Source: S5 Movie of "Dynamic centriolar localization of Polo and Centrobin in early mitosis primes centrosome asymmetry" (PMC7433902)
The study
The authors use super-resolution and live imaging of larval neuroblasts to ask when and how the two centrosomes of one cell become different, and what the kinase Polo and the centriole protein Centrobin do in this. Neuroblasts divide into a self-renewed neuroblast and a ganglion mother cell (GMC).

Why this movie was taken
It is the wild-type control for neuroblasts in which Polo is trapped on centrioles by a nanobody; no nanobody is present here. A neuroblast in a dissected larval brain carries Polo::EGFP, tagged at its own gene, and the microtubule marker mCherry::Jupiter. The caption gives Polo as green and microtubules as white, but fibres look green in the frames, so the colours may be swapped. Red and blue arrows, where present, mark the centrosomes inherited by neuroblast and GMC. Single merged panel, spinning disk confocal; clock in hh:mm, 00:00 is telophase; about 3 min per frame, from -00:12 to 01:06. Scale bar 3 µm.

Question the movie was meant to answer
Where are the centrosomes, and how much microtubule-organizing activity does each have, from one division to the next in a control neuroblast?

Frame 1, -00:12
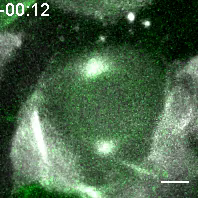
A larval neuroblast renews itself by dividing unequally, keeping most of its volume and budding off a small GMC. Each daughter inherits one centrosome, a centriole pair whose surrounding pericentriolar material nucleates microtubules. Polo kinase promotes recruitment of that material, so Polo::EGFP marks centrosomes being built up, while mCherry::Jupiter shows the microtubules they organize. Earlier work showed that in interphase the Centrobin-bearing daughter centriole stays active at the apical cortex, whereas the mother centriole loses Polo and its matrix, wanders, and matures again only as mitosis nears [PMC10074082]. This control asks how that asymmetry unfolds when Polo is free to leave centrioles.

Twelve minutes before telophase, the cell is entering mitosis, probably in late prophase: two active centrosomes lie about 8 µm apart on opposite sides, with no spindle fibres yet between them. Polo is about as abundant in the zone between them as in the surrounding cytoplasm, so it may already be entering the nucleus. The centrosomes differ modestly: both are about equally bright at their centres, but one has a broader microtubule halo, about 2 µm across against 1.6 µm. The larger is probably the apical centrosome the neuroblast will keep, and the smaller the late-maturing one bound for the GMC, beside what may be older progeny; the division will test this. Both are bright enough to saturate the display, so their Polo can't be compared. The dense microtubule bundles alongside appear to belong to neighbouring cells.

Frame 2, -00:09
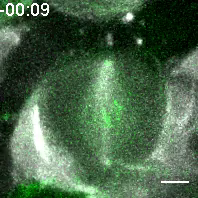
The neuroblast has entered prometaphase or early metaphase: within three minutes its two centrosomes have become the poles of a spindle. Jupiter-marked microtubules now run through the region between them, so the nuclear envelope has probably opened enough to let them reach the chromosomes. The poles have moved to about 10–11 µm apart and lie on one straight axis, which should set the neuroblast–GMC division.

Polo now forms short patches midway between the poles, most likely at kinetochores, where in other cells it helps stabilize microtubule attachments and correct errors. These patches stand apart from the fibres, so the two markers can be distinguished here and the caption's colour assignment looks right. Polo also remains at both poles, in compact foci of similar strength, although the presumed apical pole has the denser half-spindle. Both poles carry about a third less microtubule signal than before, or slightly more than that, which may mean that microtubules have moved from the asters into the spindle; a shift in focus could contribute, so this need not mean lost nucleating activity.

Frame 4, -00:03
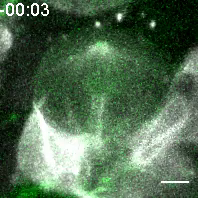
The neuroblast has passed from metaphase through anaphase and is starting to cleave unequally. At -00:06 its spindle was intact, slightly tilted and about 12 µm long. Both poles then held compact Polo foci, the basal one at least as strong as the apical, while the spindle fibres carried little Polo. The midzone patches had mostly faded, as expected when kinetochores lose Polo near anaphase onset, though a focus change could contribute. Three minutes later the continuous spindle is gone and the cell narrows toward its basal side, where neighbours press inward, probably following the furrow. Faint microtubules running toward this neck are probably the central spindle, which helps position the furrow and complete cytokinesis.

The neuroblast's larger portion keeps the centrosome called apical earlier, supporting that assignment. Its Polo focus sits at the cortex over a broad microtubule cap, so it is still organizing microtubules as mitosis ends. A Polo patch beyond the neck, slightly further basally than the earlier basal pole and at least as bright as the apical focus, probably includes the GMC centrosome. It shows no comparable microtubule cap, but the crowded basal side prevents a fair comparison.

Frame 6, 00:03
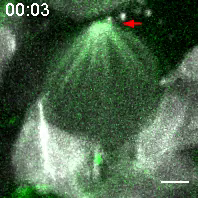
The neuroblast is finishing cytokinesis while its retained centrosome reorganizes the new cell's microtubules and Polo moves onto them. At 00:00 the central spindle had gathered into a tight bundle at the basal neck, with Polo beginning to collect on it. By 00:03 Polo is a compact spot between two short microtubule stubs, as expected of a midbody, where Polo supports cytokinesis in other cells. Whether abscission has occurred can't be seen.

The apical centrosome, now arrowed as the neuroblast's own, has grown from a flat cap into a large aster whose fibres fan down the cortex, so it stays strongly active after mitosis. The neuroblast has become conical, with this centrosome about 2 µm further apically; aster forces may contribute, as may focus or reshaping after cleavage.

The aster's fibres now carry Polo, whereas equally Jupiter-bright spindle fibres at -00:06 carried little, so this is not simply bleed-through from the microtubule marker. In fly cells, Map205 holds Polo on microtubules in interphase, lets go when phosphorylated in mitosis, and rebinds it at mitotic exit [PMC11682627]; the same switch is probably acting here. Polo spread around the pole therefore need not all be centriolar. The GMC centrosome is no longer clearly identifiable.

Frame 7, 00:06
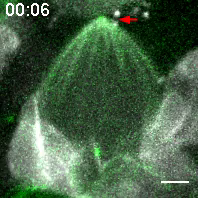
The neuroblast is settling into early interphase, with its apical centrosome still organizing the microtubules while their dense apical mass thins out. The Jupiter-bright part of the cap has roughly halved in area since 00:03, as expected if nucleation falls from its post-mitotic peak or microtubules spread out; a slight focus change could also do this. Polo shows no matching loss: it stays concentrated at the cell's tip and spreads further along the fibres, which fits continued loading onto microtubules. The centrosome is not inactivated: fibres still converge there and now trace the cortex more clearly down both flanks, leaving the interior largely free of them. The re-forming nucleus probably lies in that space, though no marker shows it.

The midbody persists, so neuroblast and GMC are probably still connected. Its Polo spot is almost unchanged in size and strength, while its microtubule stubs are thinner and tilted, perhaps as the bundle compacts or the daughters shift. The GMC presumably lies just beyond it, but no second active centrosome can be identified there, and one may be out of focus.

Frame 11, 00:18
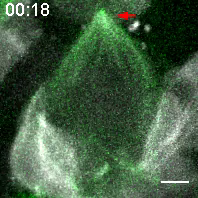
The neuroblast is taking apart its cytokinetic machinery while its apical centrosome keeps organizing interphase microtubules. Polo's midbody spot shifted basally and shrank by 00:09, and was no longer distinct at 00:12. This fits Polo leaving as cytokinesis ends, although the midbody may have left the focal plane. A short, oblique microtubule bundle now lies there, fading by 00:18; it may be a midbody remnant or GMC microtubules, so abscission remains unproven.

The apical centrosome stayed anchored at the tip, with microtubules fanning down both flanks throughout. Its microtubule signal recovered at 00:09–00:15, so the dimming at 00:06 was not a steady decline, and the weaker, blurrier fibres at 00:18 may reflect focus. Polo remains strong at the tip and its load on the fibres has risen to a plateau, roughly three times that on the metaphase spindle at equal microtubule signal, as expected if microtubules store Polo through interphase. Continued anchoring could preserve the polarity axis for the next division.

No second aster has appeared in the neuroblast. In earlier work, the mother centriole separates in early interphase and loses Polo; such a centriole would be hard to see with these markers.

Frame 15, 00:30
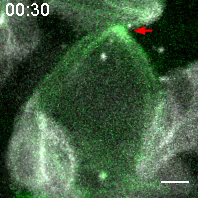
The neuroblast keeps its apical centrosome anchored and active half an hour after telophase, even as the cell changes shape. Its pointed apex rounds into a dome while the neighbour above moves against it, and the centrosome shifts about 2–3 µm with the cortex, though the cells on its basal flanks barely move. This supports cortical attachment; pressure from the neighbour or relaxation after division could cause the reshaping.

The centrosome remains a bright, compact focus from which Polo-bearing microtubules follow both flanks. At 00:21–00:24 some fibres also reach inward, probably skirting the nucleus; their later absence may reflect focus.

A small Jupiter-channel spot comes and goes beneath the apex. It lacks obvious Polo and resembles spots outside the cell, so it is probably a vesicle or aggregate. In this study's Asterless-marked neuroblast, similar Jupiter spots carry no Asterless, and the mother centriole usually has no clear microtubule focus in mid-interphase, so a mother centriole is unlikely here.

Basally, the oblique bundle I described as fading has instead persisted, rounding into a compact spot carrying both signals. It could be a midbody remnant or the GMC centrosome.

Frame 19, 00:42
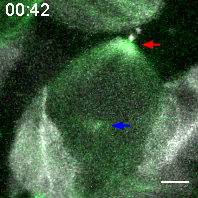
The neuroblast is probably preparing for its next mitosis, because a second centrosome is now detectable. A faint, diffuse focus of Polo and microtubule signal appears at 00:42 in the basal half of the cell, about 9 µm from the apical centrosome, and is marked as the one the next GMC will inherit. This fits the mother centriole regaining Polo and matrix after a quiet interphase. Its sudden appearance could also reflect movement into focus, and its earlier path wasn't seen.

The apical centrosome stays far stronger: its microtubule cap broadens and brightens from 00:36, suggesting rising nucleation, although fibres along the flanks become less distinct. Between 00:39 and 00:42 the apex rounds and draws away from the neighbour above, carrying this centrosome along; early mitotic rounding is likely, but relaxation or neighbour movement is possible.

The basal spot seen at 00:30 is replaced by oblique fibres at 00:33, so it is less likely to be a stable GMC centrosome.

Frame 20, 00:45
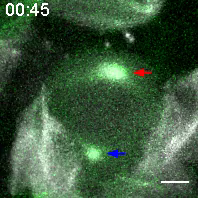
The neuroblast is now clearly in late interphase or prophase, because its second centrosome has matured quickly. In three minutes the faint basal patch has become a bright, compact focus about 1.4 µm across carrying both signals, which strengthens the reading that the mother centriole is regaining Polo and matrix, and with them nucleating activity. Better focus may exaggerate the speed, but another wild-type neuroblast in this study shows a similar faint-to-bright change within three minutes.

The apical centrosome still holds nearly twice as much microtubule signal, its cap condensed into a lens-shaped mass while the fibres along the flanks have become hard to see; saturation prevents a Polo comparison. Remaining fibres also carry less Polo. Together these changes fit interphase microtubules being replaced by dense mitotic asters and Polo being released from them. Polo is excluded from a zone about 6 µm across between the centrosomes, and no fibres cross it, so the nuclear envelope is probably intact.

Both centrosomes moved basally by about 3 µm but stayed about 9 µm apart, so they are not separating further. The apex also retracts while flanking cells barely move, consistent with mitotic rounding. Faint cytoplasm now appears beyond the apical centrosome; it may have left the cortex, or the cell may have tilted.

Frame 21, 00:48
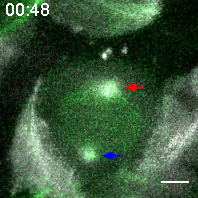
The neuroblast is probably in late prophase, with Polo entering the nucleus. The zone between the centrosomes, darker than the surrounding cytoplasm at 00:45, now carries diffuse Polo and stands out above the cytoplasm around it: its Polo signal about doubles while Jupiter there rises only slightly. In other fly cells, activated Polo is imported shortly before nuclear envelope breakdown [PMC5700101]. The envelope may already be starting to open, but no fibres cross the zone and no kinetochore patches have formed. At the same time, Polo on microtubules falls to near its mitotic level, so release from them may supply some of the nuclear pool.

The apical centrosome changes from a lens-shaped cap to a smaller, rounder focus and moves about 2 µm basally while its partner hardly moves, shortening their spacing from about 9 to 7 µm. With more cytoplasm now visible apically, it may be sitting against the nucleus rather than the cortex, although tilting or a focus change could explain this. Its microtubule signal is nearly unchanged, so the centrosome has compacted without losing activity. It still exceeds the basal centrosome's, but by slightly less than before.

The cell also broadens against one flanking neighbour, supporting mitotic rounding.

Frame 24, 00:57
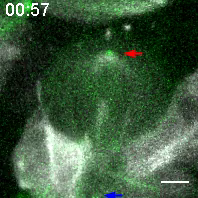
The neuroblast completes its spindle and begins its next unequal cleavage, about an hour after the last. By 00:51 microtubules join poles almost 12 µm apart and Polo patches, probably kinetochores, sit between them, so the nuclear envelope has probably opened. At 00:54 the spindle is denser, the patches are fading, and the poles are nearly 13 µm apart, consistent with late metaphase or early anaphase. The spindle fibres again carry little Polo. By 00:57 the spindle has split into an apical microtubule cap and a basally displaced bundle, probably the central spindle, leading to a narrowing neck while a flanking neighbour fills the indentation.

Both centrosomes shrink to compact Polo foci at 00:51–00:54, the basal one at least as strong as the apical, so the prophase inequality has gone. The apical pole holds only about half its prophase microtubule signal. A drop also accompanied spindle assembly at -00:09, so microtubules probably shift from asters into the spindle, though focus could contribute. The apical focus returns to the cortex, so its earlier basal displacement was temporary. The other lies beyond the neck, toward the future GMC, as predicted, but is too near the frame edge to judge its activity.

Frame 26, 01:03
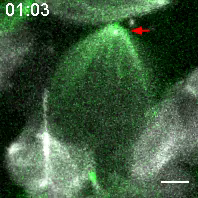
The neuroblast is finishing its second cytokinesis, and its retained centrosome repeats its behaviour from an hour ago. By 01:00 the central spindle has collapsed into a strong Polo spot at the neck with a microtubule stub reaching into the neuroblast, as expected of a forming midbody. By 01:03 this spot is as large and strong as before but about 3 µm further basally, with a stub now visible mainly on the GMC side. Abscission can't be confirmed.

The apical centrosome expands by 01:00 into a dense cap with fibres fanning through the apical half, so it regains strong organizing activity within minutes. Polo reloads onto these fibres and by 01:03 is back near its interphase level, so its release in mitosis and return at mitotic exit recur in both divisions. By 01:03 the microtubule cap is less dense and its fibres mostly follow the cortex, leaving the interior clearer, probably where the nucleus re-forms. The centrosome also moves about 2 µm apically as the cell becomes conical again, so this reshaping recurs after each division here. A Jupiter-rich spot lies just beneath the apical Polo; it may be the centrosome core or an overlapping outside particle. The GMC centrosome is no longer identifiable.

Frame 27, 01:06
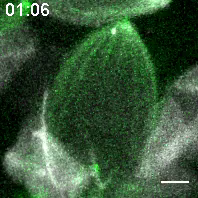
The neuroblast enters its next interphase with its apical centrosome still active while the dense microtubule cap thins out, as it did at 00:06. The Jupiter-bright part of the cap roughly halves, whereas Polo falls only by about a tenth, so most Polo stays at the apex and on the fibres. Finer fibres still fan from the cap and trace both flanks around a clear interior. The cap shifts about 1–1.5 µm sideways with the pointed apex, supporting cortical attachment, though focus may contribute to the dimming.

The Jupiter-rich spot stays behind, now over 1.5 µm from the cap, so it is less likely to be the centrosome core I suggested at 01:03. A vesicle or aggregate is more likely than a separating mother centriole: in this study's Asterless-marked neuroblast, similar Jupiter spots carry no centriole marker. Here, neither marker identifies centrioles.

Basally, the Polo spot at the midbody weakens, with thin microtubule stubs on both sides, so the daughters may still be connected. The GMC centrosome remains unidentified. Across both cycles, the neuroblast keeps the apical centrosome. In the one full interphase seen, its partner becomes detectable only shortly before mitosis.

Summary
A neuroblast renews itself by dividing unequally, and its two centrosomes alternate between asymmetry and near-equality. At -00:12 both are active, the apical one with a broader microtubule halo. They become spindle poles with similar Polo foci by -00:09, and the cell cleaves by -00:03. The neuroblast keeps the apical centrosome, which forms a broad aster by 00:03 while Polo marks the probable midbody. The microtubule cap then thins, but the centrosome stays active at the apical cortex through interphase, with Polo-bearing microtubules following the flanks.

A second centrosome becomes detectable only at 00:42, basally, and brightens within three minutes. This fits the mother centriole regaining Polo and pericentriolar material, which nucleate microtubules, before mitosis. Polo leaves the microtubules at 00:45–00:48 and appears in the probable nucleus at 00:48. The spindle forms by 00:51, and cleavage follows by 00:57. The apical centrosome rebuilds its aster and Polo reloads onto microtubules by 01:00–01:03. Focus changes limit intensity comparisons, and abscission was not shown.

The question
The movie answers this partly. The retained centrosome is clear: it stays apical and organizes microtubules throughout interphase (00:03–00:42), briefly moving inward in prophase (00:45–00:48). Its partner has no detectable activity until 00:42, about 9 µm away on the basal side, and holds only about half to two-thirds as much microtubule signal at 00:45–00:48. As spindle poles, both carry similar Polo foci (-00:09 to -00:06 and 00:51–00:54), the basal one at least as strong in metaphase. By 00:57 the partner lies toward the new GMC. In this cell, then, the asymmetry strongly favours the apical centrosome until shortly before mitosis.

The partner's interphase position, its separation from the apical centrosome and its long-term fate in either GMC are not resolved. The markers can be told apart on fibres and at spindle poles, but saturation hides Polo differences in prophase (-00:12, 00:45–00:48), and Polo on microtubules mixes with centriolar Polo at the apex.

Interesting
1. Polo's load on microtubules switches with the cell cycle: low on both spindles, rising from 00:00–00:03, about three times higher through most of interphase, and falling at 00:45–00:48. Map205, which binds Polo in fly interphase and releases it in mitosis [PMC11682627], probably makes microtubules a Polo reserve. Confidence is high for the switch, because equally Jupiter-bright fibres differ and it repeats, which argues against bleed-through; it is moderate for Map205. Test: Map205 loss, or Polo that cannot bind it.

2. Polo fills the zone between the centrosomes at 00:48, before a spindle is visible and as it leaves microtubules. Nuclear import could prepare Polo for kinetochores. Confidence is moderate, because early envelope opening is not excluded. Test: add lamin and a nuclear-import reporter, image faster, and mutate Polo's nuclear localization signal [PMC5700101].

3. The neuroblast becomes conical after both divisions, with its active centrosome at the tip, and rounds before mitosis. Centrosome anchoring or aster forces may shape the apex. The shape change is clear here, but another wild-type neuroblast in this study stays rounded with an active apical centrosome, so a cone is not required for anchoring, and neighbours may contribute. Test: ablate the apical centrosome or depolymerize microtubules after cytokinesis, with a membrane marker, in isolated and tissue-embedded neuroblasts.

